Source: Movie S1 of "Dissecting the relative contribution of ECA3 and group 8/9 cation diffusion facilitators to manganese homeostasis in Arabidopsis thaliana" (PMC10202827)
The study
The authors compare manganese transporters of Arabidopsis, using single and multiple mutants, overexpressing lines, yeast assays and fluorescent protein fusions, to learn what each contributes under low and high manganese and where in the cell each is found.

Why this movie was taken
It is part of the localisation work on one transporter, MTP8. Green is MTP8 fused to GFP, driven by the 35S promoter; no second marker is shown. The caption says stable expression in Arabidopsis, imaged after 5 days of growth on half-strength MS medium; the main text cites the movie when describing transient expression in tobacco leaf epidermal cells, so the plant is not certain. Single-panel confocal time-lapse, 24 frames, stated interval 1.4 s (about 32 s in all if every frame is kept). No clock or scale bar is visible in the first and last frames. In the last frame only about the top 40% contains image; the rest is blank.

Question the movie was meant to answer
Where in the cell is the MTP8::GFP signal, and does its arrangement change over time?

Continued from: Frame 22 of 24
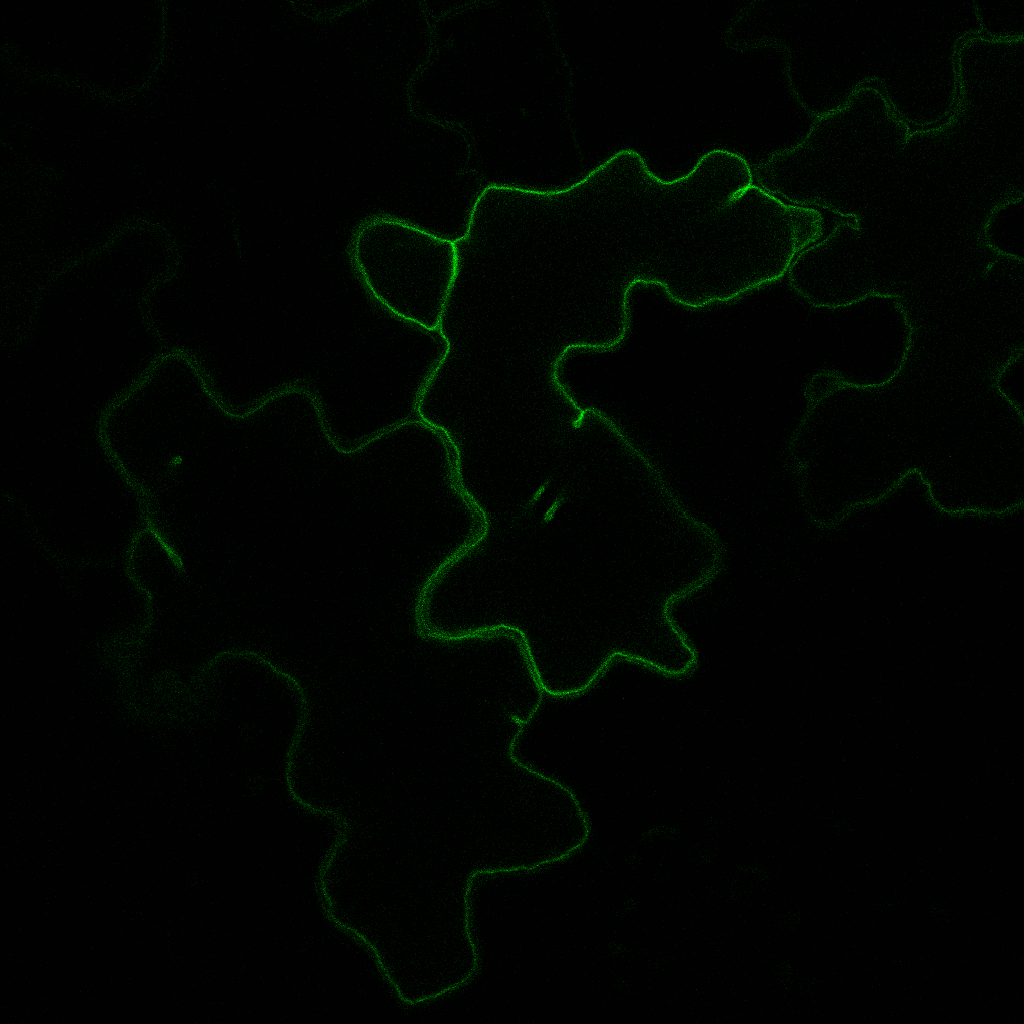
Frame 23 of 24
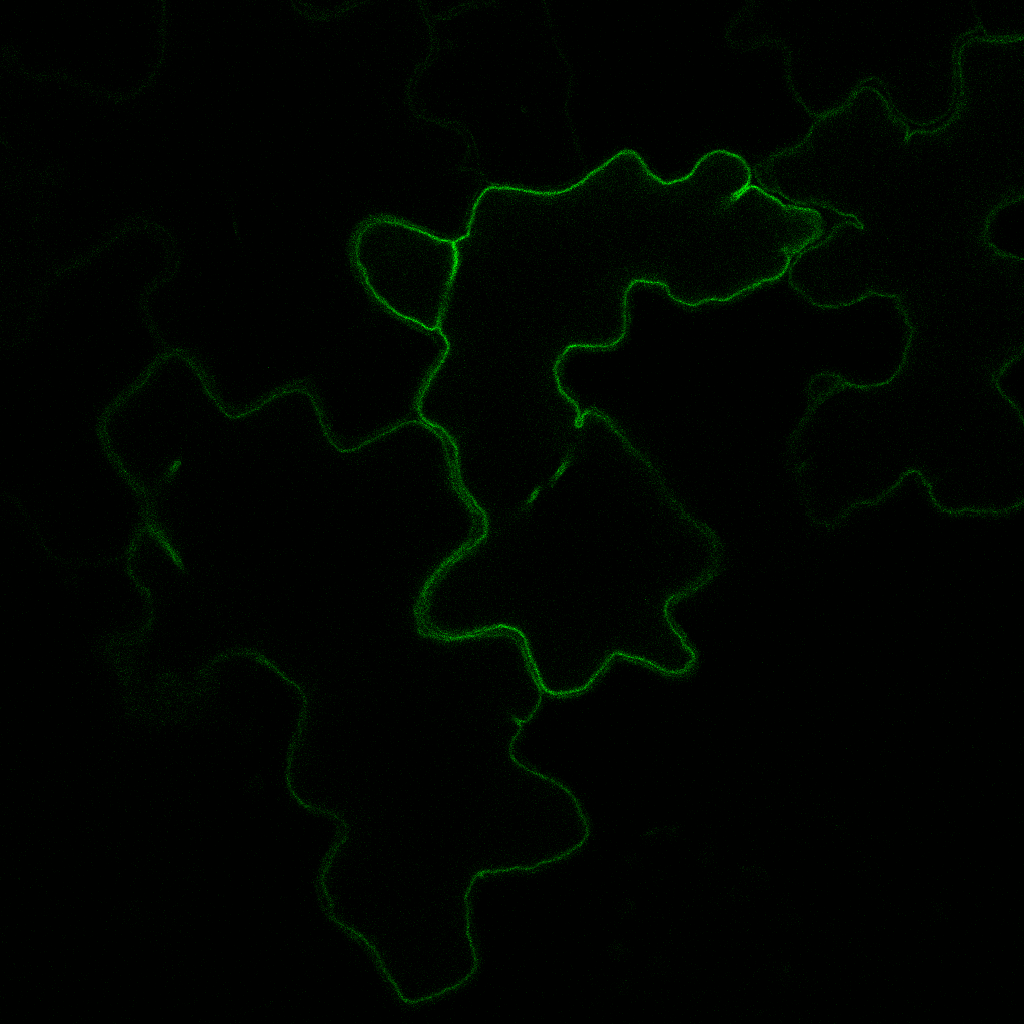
The two strands in the brightest cell's vacuole, as I read the MTP8::GFP streaks, go from lying side by side to nearly end to end within about 1.4 s. Matching them by length and width, the streak that began as the isolated spot probably slid past, while the central strand barely shifted. Their line points toward the hook at the waist, whose tip still encloses a tiny loop. Two strands sliding past each other fit best; one strand anchored at the hook and weaving through the section would look similar, and no continuous link is visible. Actin–myosin pulling remains the probable cause.

At the right lobe tip, the faint septum between the ring and the main vacuole is lost again, leaving haze and a short stub. Because it broke and re-formed earlier, a tonoplast fold moving through the section is much likelier than fusion of a separate small vacuole. In the left-hand neighbour, the isolated spot lengthens into a rod, again like a strand cut obliquely. In the right-hand neighbour, a spot that had been drifting through the vacuole since the start is gone. The first partition still spans its neck, though its lower half is dim.

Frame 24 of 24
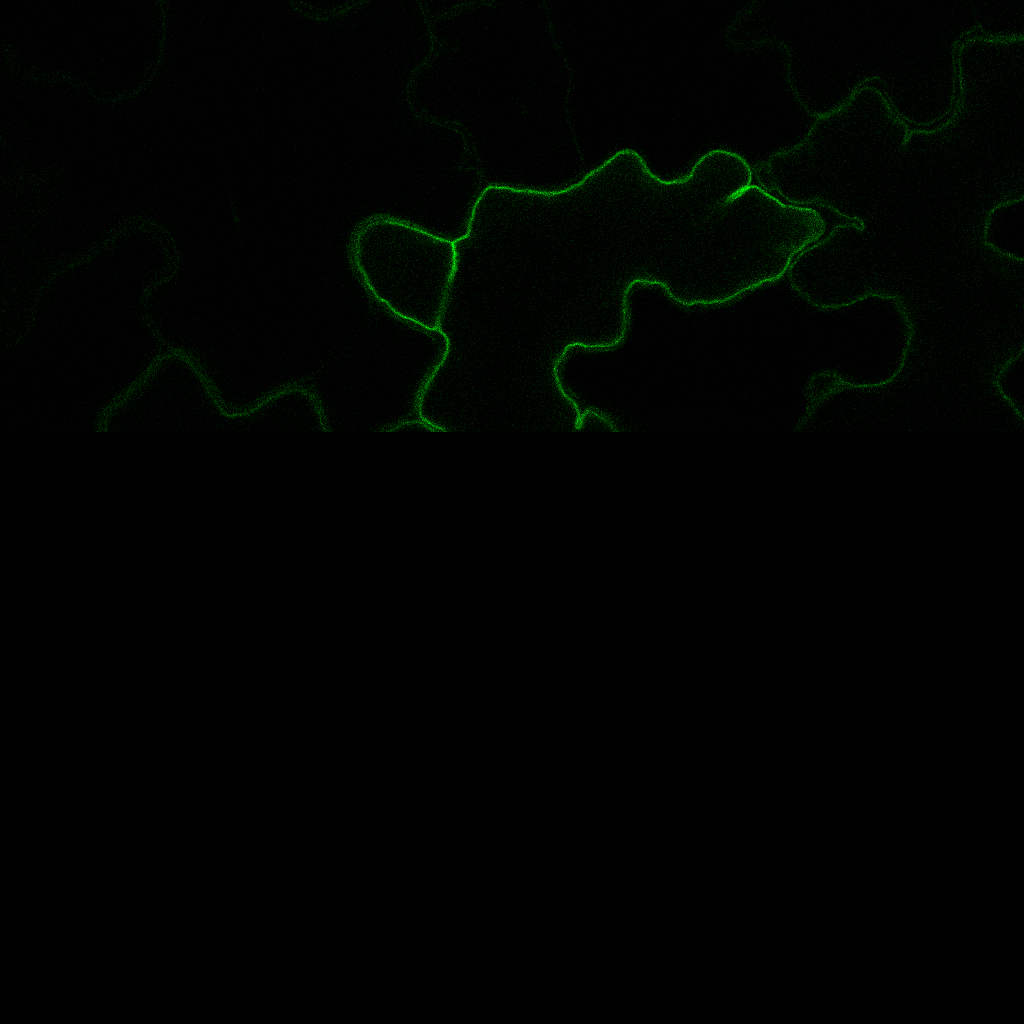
The membrane carrying MTP8::GFP is still being remodelled in the part of the leaf that was recorded. The scan stops partway, so the blank area is not loss of protein, and the two central strands and the left-hand neighbour's rods cannot be followed to an end.

At the right lobe tip of the brightest cell, the septum's last stub disappears, leaving haze inside a rounded tip. This septum has come and gone before, so a tonoplast fold moving out of the section is far likelier than fusion of two vacuoles. The short fold above it lengthens slightly into the vacuole, and the small loop in the right-hand neighbour blurs. The first partition still spans its neck, dim in its lower half, so some strands outlast others by many seconds.

Across the movie, mobile folds and bridges inside stable cell outlines favour tonoplast, where MTP8 could load manganese into the vacuole. The first partition's signal, at its clearest about twice that of the lining, fits tonoplast on both sides of a thin sheet of cytoplasm. Neither transport nor a tonoplast marker is shown, and 35S overexpression may affect localisation.

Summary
A large vacuole fills each pavement cell, pressing cytoplasm against the wall and leaving thin strands across its interior. From other work, MTP8 sits in the tonoplast (PMC5591227) and moves manganese from cytosol into vacuole.

At 0 s, MTP8::GFP lines the cell edges and marks folds, loops and strands, while vacuole interiors stay dark. By about 8 s, folds swing and a ring at one lobe tip widens. By about 13 s, a membrane bridge closes the neck of one lobe in the brightest cell and lasts to the end. A second bridge appears near 15 s and is gone by 27 s; a partition in another lobe is lost by 21 s. A stub separated by 13 s becomes a drifting spot, then a streak that lies beside the central strand at 29 s and end to end with it at 31 s. The lobe-tip septum breaks at 13 s, is continuous again at 17–20 s, then fades and is absent at 32 s.

Cell outlines barely move, so the changes are internal. Actin–myosin is the probable driver.

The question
MTP8::GFP most likely lies in the tonoplast, and its arrangement changes within seconds. The movie answers localisation partly: without a second marker, the peripheral line alone could be plasma membrane. Loops and folds (frames 1 and 7), the bridge across the lobe neck (frames 9–24) and the second bridge (frames 12–17) make tonoplast the better reading. At its clearest the first bridge carries about twice the lining's signal, as two tonoplasts around a thin sheet of cytoplasm would, and some spots have dark cores (frames 14–15), unlike a cytosolic label. I see no dense population of small puncta typical of Golgi labelling, although isolated spots occur.

It answers the second part clearly: membrane profiles move, appear and vanish (frames 7, 16, 22), although single-plane imaging cannot separate remodelling from movement through the section. Transport is not tested, and the 35S promoter may affect placement.

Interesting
1. One bridge persists for about 20 s while its neighbours disappear. Its lower attachment slides until about 18 s, then holds, though its lower half dims and brightens. Its anchorage may be more stable, perhaps through actin bundles. Persistence in this plane is clear; the cause is a guess. Co-image an actin marker and treat with latrunculin B, using fast z-stacks.

2. The septum at the lobe tip opens, closes and opens again. A tonoplast fold moving through the section is much likelier than a small vacuole fusing; I am fairly confident, because fusion would not reverse in seconds. In tobacco cells, tonoplast sheets that look closed in one section have gaps (PMC1190192). A dye filling the vacuole lumen plus fast 3D imaging would show whether the compartments stay continuous; photobleaching that dye could also test whether the bridged lobe is sealed off.

3. Both dimmer neighbours remodel too: the left-hand one extends a rod and turns a fold into a spot, and the right-hand one has a spot that drifts through its vacuole until about 29 s. Remodelling therefore probably does not require the strongest expression; I am moderately sure. GFP self-association has been proposed to promote bulbs in the tonoplast (PMC4411111), so compare native-promoter and monomeric-GFP lines with an independent tonoplast marker.

